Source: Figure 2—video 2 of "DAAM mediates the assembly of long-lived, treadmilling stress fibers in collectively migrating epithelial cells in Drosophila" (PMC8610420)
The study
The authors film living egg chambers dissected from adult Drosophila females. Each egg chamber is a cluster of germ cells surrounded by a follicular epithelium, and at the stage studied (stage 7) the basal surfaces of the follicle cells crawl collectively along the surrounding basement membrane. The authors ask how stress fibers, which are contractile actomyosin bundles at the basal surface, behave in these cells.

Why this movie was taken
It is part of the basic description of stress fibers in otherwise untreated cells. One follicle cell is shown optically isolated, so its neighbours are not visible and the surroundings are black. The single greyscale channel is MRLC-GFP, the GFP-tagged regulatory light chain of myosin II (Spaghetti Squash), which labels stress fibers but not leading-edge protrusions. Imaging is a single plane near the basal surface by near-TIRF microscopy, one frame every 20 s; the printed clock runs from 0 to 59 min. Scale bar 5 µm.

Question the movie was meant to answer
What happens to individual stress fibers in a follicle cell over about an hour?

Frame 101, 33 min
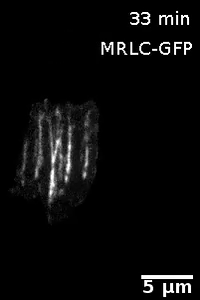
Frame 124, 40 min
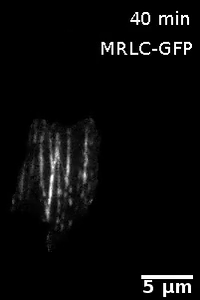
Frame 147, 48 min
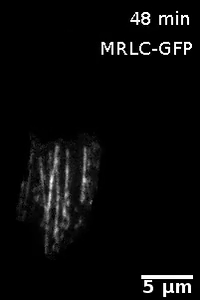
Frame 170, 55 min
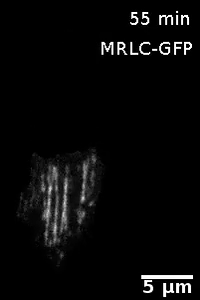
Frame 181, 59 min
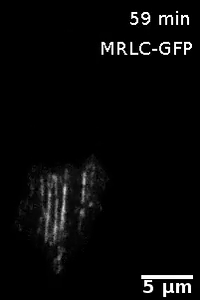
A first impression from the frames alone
A myosin focus at the front end of a fiber becomes an internal mark as new fiber grows past it. Seen: at 32-33 min a bright spot sits at the front end of this fiber. Around 40-47 min a bright focus at nearly the same substrate position has fainter, then solid, fiber ahead of it while the rear end comes forward. By 55 min it lies well inside the fiber. Inference: the old terminal adhesion may persist as an internal anchor, so one fiber would have several adhesions of different ages and could survive loss of its rear one. This would explain how a fiber outlasts the ground it was built on.

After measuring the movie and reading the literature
Fiber grows past its old front-end spot
In one crawling fly egg-chamber cell, a bright myosin spot at the front tip of one contractile fiber stayed almost fixed while new fiber formed ahead of it, so the old tip ended up inside the fiber, which is the growth mode the source paper itself reports.

Two tests that the reader's inference needs cannot be run on this movie: there is no adhesion label under the focus, and nothing removes the fiber's rear adhesion. For this focus, 'internal anchor' therefore stays an inference.

What is seen is sound, for one focus on one fiber in one cell. Follicle cells crawl over the basement membrane while gripping it through stress fibers. A myosin spot at the front tip of the flank fiber is one continuous structure from frame 100 to about 165, with no step above 2.2 px. At frame 99 almost no signal lies ahead of it (13 grey levels against 135). By frame 141 the zone ahead has reached 106, and the front end has moved from y 177 to about 203. The spot moves at 0.043 µm/min while the cell moves at 0.19-0.20. The new part begins as a separate spot 2.5 µm ahead, and the gap then fills. From about frame 160 the spot dims and creeps faster; after 165 its identity is uncertain.

Does it repeat? In Figure 4 video 1, where paxillin marks adhesions, 67 of 97 front-starting paxillin tracks of at least 3 min become internal. In the main movie 50 of 107 front-starting myosin tracks do. So the change is common, not universal. With tracks of at least 10 min the counts are 52 of 54 and 26 of 30, but that filter helps force the result, since the cell advances about 1.9 µm in that time. Figure 2 video 1 is no independent repeat, because it contains this same cell.

The explanation is treadmilling, and the paper states it: front-forming adhesions stay put and 'transition to being internal adhesions'. Figure 4 plots it for paxillin and myosin, and fibers average 5.5 adhesions. When migration stops, internal adhesions are lost.

Against the reader's mechanism: only 53% of myosin peaks lie within 0.3 µm of a paxillin peak, against 22% when shifted, and channel leak is excluded in one direction only. The paper also reports that 82% of fibers end in a separate sliding adhesion, while stationary adhesions typically disassemble before the rear arrives. Falling back on an older internal anchor is therefore not the reported way a fiber persists. The 22 min life of this focus is not unusual: 22 of 97 paxillin tracks last as long.

Verdict: a real example of the paper's main finding, in a movie made to show it. Nothing new remains beyond describing this one fiber.

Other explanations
Two different spots mistaken for one (about 3% up to frame 165): against, gap-free track with steps ≤2.2 px. After 165 it is a real possibility (two peaks).
Myosin clump with no adhesion beneath (about 25% for this focus; compatible with treadmilling): for, 47% of MRLC peaks have no paxillin peak within 0.3 µm; against, near-stationary position while the cell moves. Untestable here.
Two fibers joining end to end (about 10%): for, the forward part starts as an isolated spot 2.5 µm ahead; against, the paper describes normal growth as a new front adhesion then linked by a coalescing segment.
Focus or bleaching artefact (under 2%): against, signal rises only in front of the focus while the movie dims.
Stage drift setting the apparent speed (about 5%): no fixed landmark in this movie; the similar low speed in Fig 4 video 1 is the only independent support.

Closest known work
PMC8610420 (opened, source): the same process, with adhesion labels, kymographs and lifetimes. What is left as new: nothing but the description of this one fiber.
PMC7263567 (opened by keyword): integrins maintain basal stress fibers in follicle cells and localise at the fiber ends; the passages returned describe no front growth or terminal-to-internal change.
PMC7877910 (not opened): cortical stress fibers assembled by myosin in cells; different route.
PMC10325090 (not opened): model of one adhesion elongating under an actin fiber.
Cetera et al. 2014, cited by the source for adhesions along fibers, was not found in search and not read.

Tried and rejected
Different structures at 33 and 40 min: rejected by linking. Focus riding with the cell: rejected, 0.043 against 0.19-0.20 µm/min. Peculiar to this fiber: rejected, though only 50 of 107 front-starting MRLC tracks of ≥3 min (43 of 74 ≥5 min, 26 of 30 ≥10 min) do the same. My own first use of the ≥10 min counts as strong support: withdrawn, the length filter partly forces them. Fig 2 video 1 as a repeat: withdrawn, it holds the same cell. MRLC focus as a stand-in for an adhesion: only partly (53% against 22%). An unusually long-lived focus: rejected (22 of 97 paxillin tracks as long). CK-666 as a negative control: 34 tracks give only speeds, inconclusive. Consistent MRLC-behind-paxillin offset: not found, peak at zero. Bleed-through: small one way, unresolved the other.

